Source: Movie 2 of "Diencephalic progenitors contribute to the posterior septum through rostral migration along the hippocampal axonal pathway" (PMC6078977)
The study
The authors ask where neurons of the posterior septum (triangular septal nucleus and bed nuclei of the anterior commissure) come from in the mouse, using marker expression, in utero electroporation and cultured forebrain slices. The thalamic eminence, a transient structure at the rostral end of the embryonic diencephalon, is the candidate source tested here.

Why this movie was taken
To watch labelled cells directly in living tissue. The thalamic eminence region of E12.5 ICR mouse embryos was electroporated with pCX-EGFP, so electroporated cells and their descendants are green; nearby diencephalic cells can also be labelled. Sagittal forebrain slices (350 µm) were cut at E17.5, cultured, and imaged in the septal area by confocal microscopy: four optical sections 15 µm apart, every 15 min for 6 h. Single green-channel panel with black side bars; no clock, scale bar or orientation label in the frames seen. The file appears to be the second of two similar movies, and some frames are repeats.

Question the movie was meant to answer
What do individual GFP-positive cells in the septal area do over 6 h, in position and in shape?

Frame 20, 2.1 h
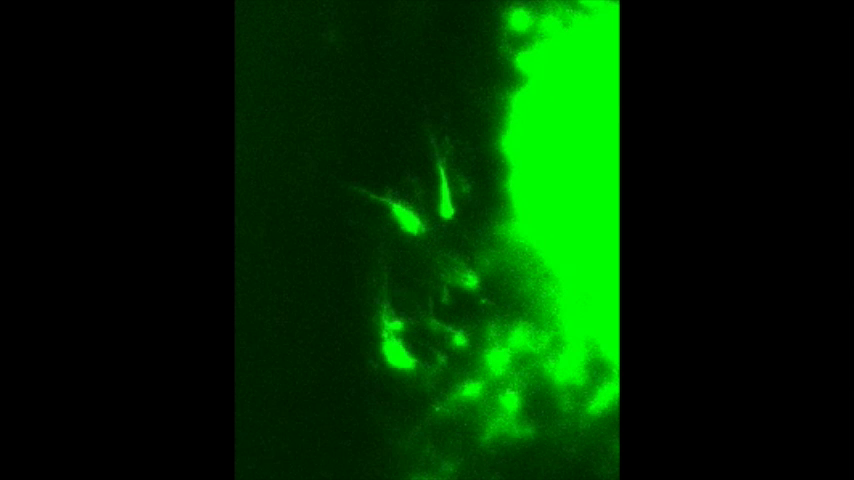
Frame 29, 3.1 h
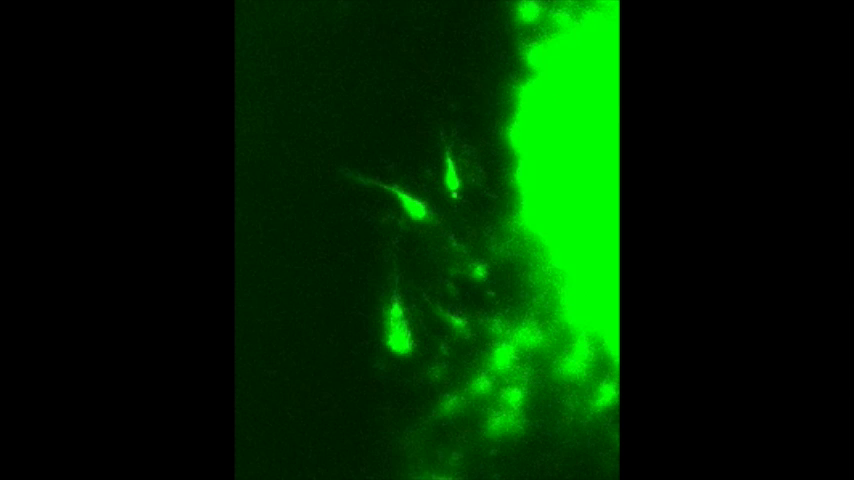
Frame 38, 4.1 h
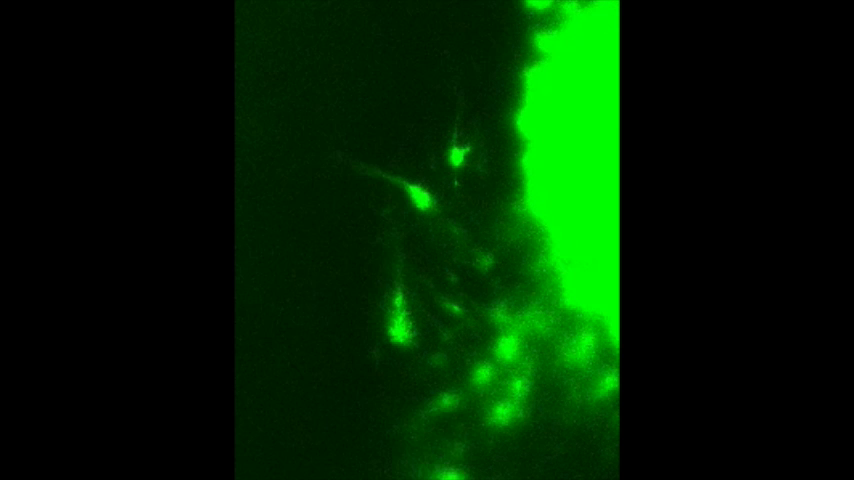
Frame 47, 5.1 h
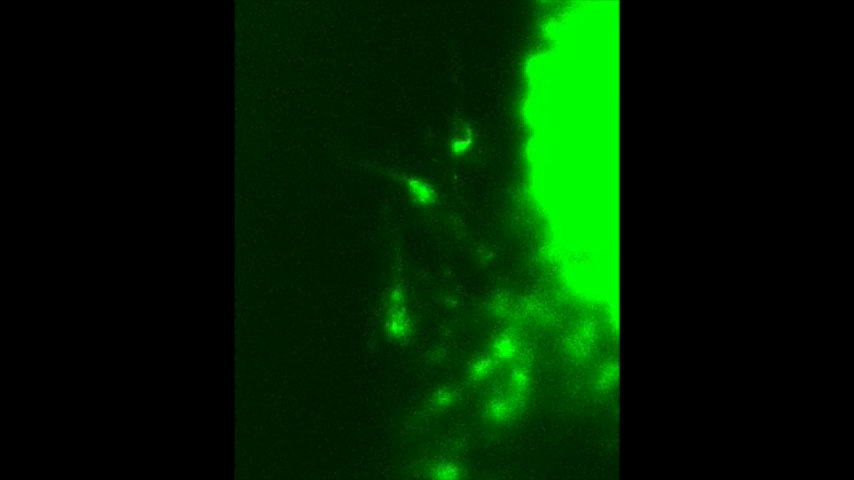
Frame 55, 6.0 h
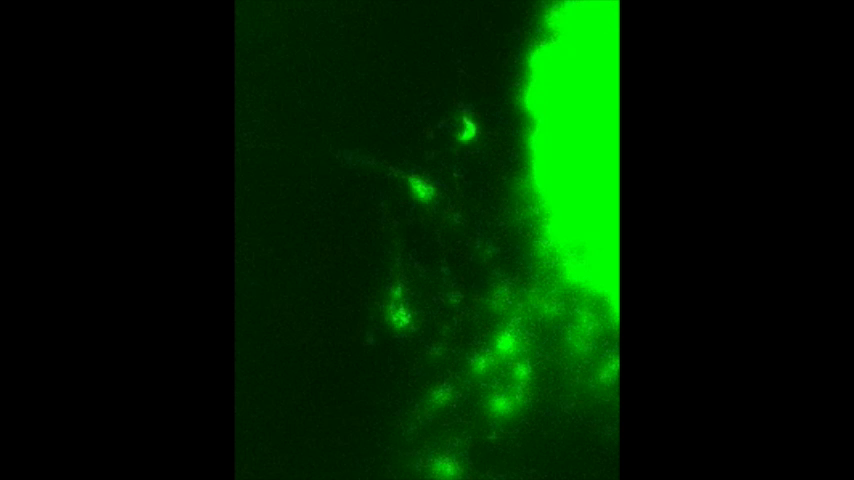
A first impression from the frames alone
The neuron turns by growing a branch from its soma, then pours its body into it around a round dim space. Seen: a bud on the front flank (about 3.8-3.9 h) becomes a curved branch by 4.8 h. The soma becomes a cup by 5.1 h and a displaced crescent at 6.0 h, while the trailing bead only drifts. Known: migrating interneurons often turn by choosing among branches of the leading process. Here the branch starts at the soma itself, and the soma deforms strongly while following it. Inference: the cell may be squeezing round an unlabelled cell or fibre bundle, or wrapping an object. A vacuole or phototoxic rounding would give a similar outline.

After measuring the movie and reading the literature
A migrating neuron sidesteps along a side branch
One of about eight followable neurons migrating in embryonic mouse septum slices put out a side branch at the front of its cell body and then moved its body into it in a crescent shape; why it did so was not tested.

What could not be tested comes first. The movie has no label for nuclei, neighbouring cells, axons or dying cells, and only four optical sections 15 µm apart. Why this neuron changed shape is therefore untested.

The shape change itself is seen. In 25 distinct time points, one isolated neuron advances along a straight leading process, acquires a side branch, becomes cup-shaped and ends as a crescent. The branch stands well above the opposite flank. The late body is less convex than its neighbour, although touching cells can score as low. It is 1 of 3 followable neurons here and 0 of about 5 in Movie 1, where crowding weakens the negative.

Measurement narrows the first reading. The branch is detectable by 3.25 h, not 3.8 h. The soma centre is then about 16 px behind it and closes to about 6 px in the next hour, whichever landmark is used. But the soma's front edge is only about 2 px behind the branch at onset, and landmarks disagree by up to 4 px. So the branch lies at the soma front or the base of the leading process; the file cannot separate the two. The dim space is open on the left and never a closed ring, and it first appears between two processes. A vacuole or the cell's own nucleus is unlikely. The path leans about 20, then 35 degrees off its axis and the branch tip curls back: a sidestep more than a turn. Dimming is shared by the neighbour, so it need not mean death.

I infer that the soma followed a selected branch. An unlabelled cell or fibre bundle of about 10 µm would explain the fork and the curl, and the stream runs along the fornix, but a curved branch alone would look the same. The old process may have left focus rather than retracted, and a hazy patch on the right is unexplained.

The source paper prints this cell in Fig. 6H, crescent included, as an example of dorsal migration, without discussing branch or shape in the passages read. The nearest known case is a dopaminergic neuron in slice whose soma moves to a branch point and then drops one process. Interneurons select branches, and zebrafish horizontal cells bend around a neighbour. What remains new is one cell of another population with a crescent-shaped body: a new case of a known behaviour, and a modest one.

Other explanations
1. Branch born strictly on the soma, as the first reader wrote: open. The front edge is within about 2 px of the branch at onset, which is below what this file can separate. It is a variant of the best reading.

2. Vacuole or the cell's own dark nucleus, about 8%. Against: open on the left, no ring, and first seen between two processes ahead of the soma. Untagged EGFP normally fills the nucleus (established knowledge). No nuclear marker to settle it.

3. Phototoxic rounding or early death, about 10%. For: summed signal falls from about 150,000 to 90,000. Against: the neighbour also falls, from about 117,000 to 71,000; no blebs seen; displacement continues to the end. No viability dye.

4. A separate overlapping cell or process, about 12%. For: coarse z, and a faint hazy patch to the right, 15-19 grey levels above the mirror side at 3.25-4.0 h and gone by 6 h, unexplained. Against: the branch is continuous with the soma front and the body moves into it; the bay opens away from the patch.

5. Drift or focus change alone, about 5%. Against: displacement and shape change are local.

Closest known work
Nearest: PMC6349407 (opened), midbrain dopaminergic neurons in slices. Fig. 8C: a cell with a branched leading process moves its soma to the branch point, becomes multipolar, retracts one process and is bipolar again. Same sequence. Different neuron type, and no crescent is described in the passages read. What is left as new here is only the population (posterior septal stream) and the crescent shape, in one cell.

PMC9208757 (opened): zebrafish horizontal cells bend to circumvent a mitotic neighbour that is visible in a nuclear label; here no obstacle is visible.

PMC7642122 (opened): cortical interneurons, growth-cone splitting, interstitial side branches and movement of the cell body in the selected direction.

PMC10538647 (opened): review of branch selection, nuclear translocation and retraction of unselected branches.

PMC1950908 (opened): interneurons change course after contact with radial glia, possibly a physical obstruction.

PMC3356577 (opened): states that new branches allow rapid changes of direction, citing Martini 2009 (not opened).

PMC11412908 (opened): branching statistics in interneurons; no equivalent sequence in the passages read.

PMC7239880 (opened): the same posterior septal neurons along the fornix; leading processes parallel to axons; no live branch-turning in the passages read.

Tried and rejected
- "Branch clearly ahead of the soma, fixed in tissue": my first wording, narrowed. The centre lags by about 16 px but the front edge by only about 2 px, and landmarks disagree by up to 4 px.
- Crescent wraps the hazy patch on the right: rejected; the bay faces left and up.
- Enclosed vacuole: no ring by angular profile or Euler number; the Euler measure did find a hole elsewhere.
- Solidity as a specific crescent test: rejected; touching cells also score low.
- Tissue drift by cross-correlation: the two regions disagree, since dense cells move and the saturated edge recedes.
- Hour labels in a check for Movie 1 are wrong (near-repeats counted as new); a check uses frame numbers only.
- A first drift script failed.

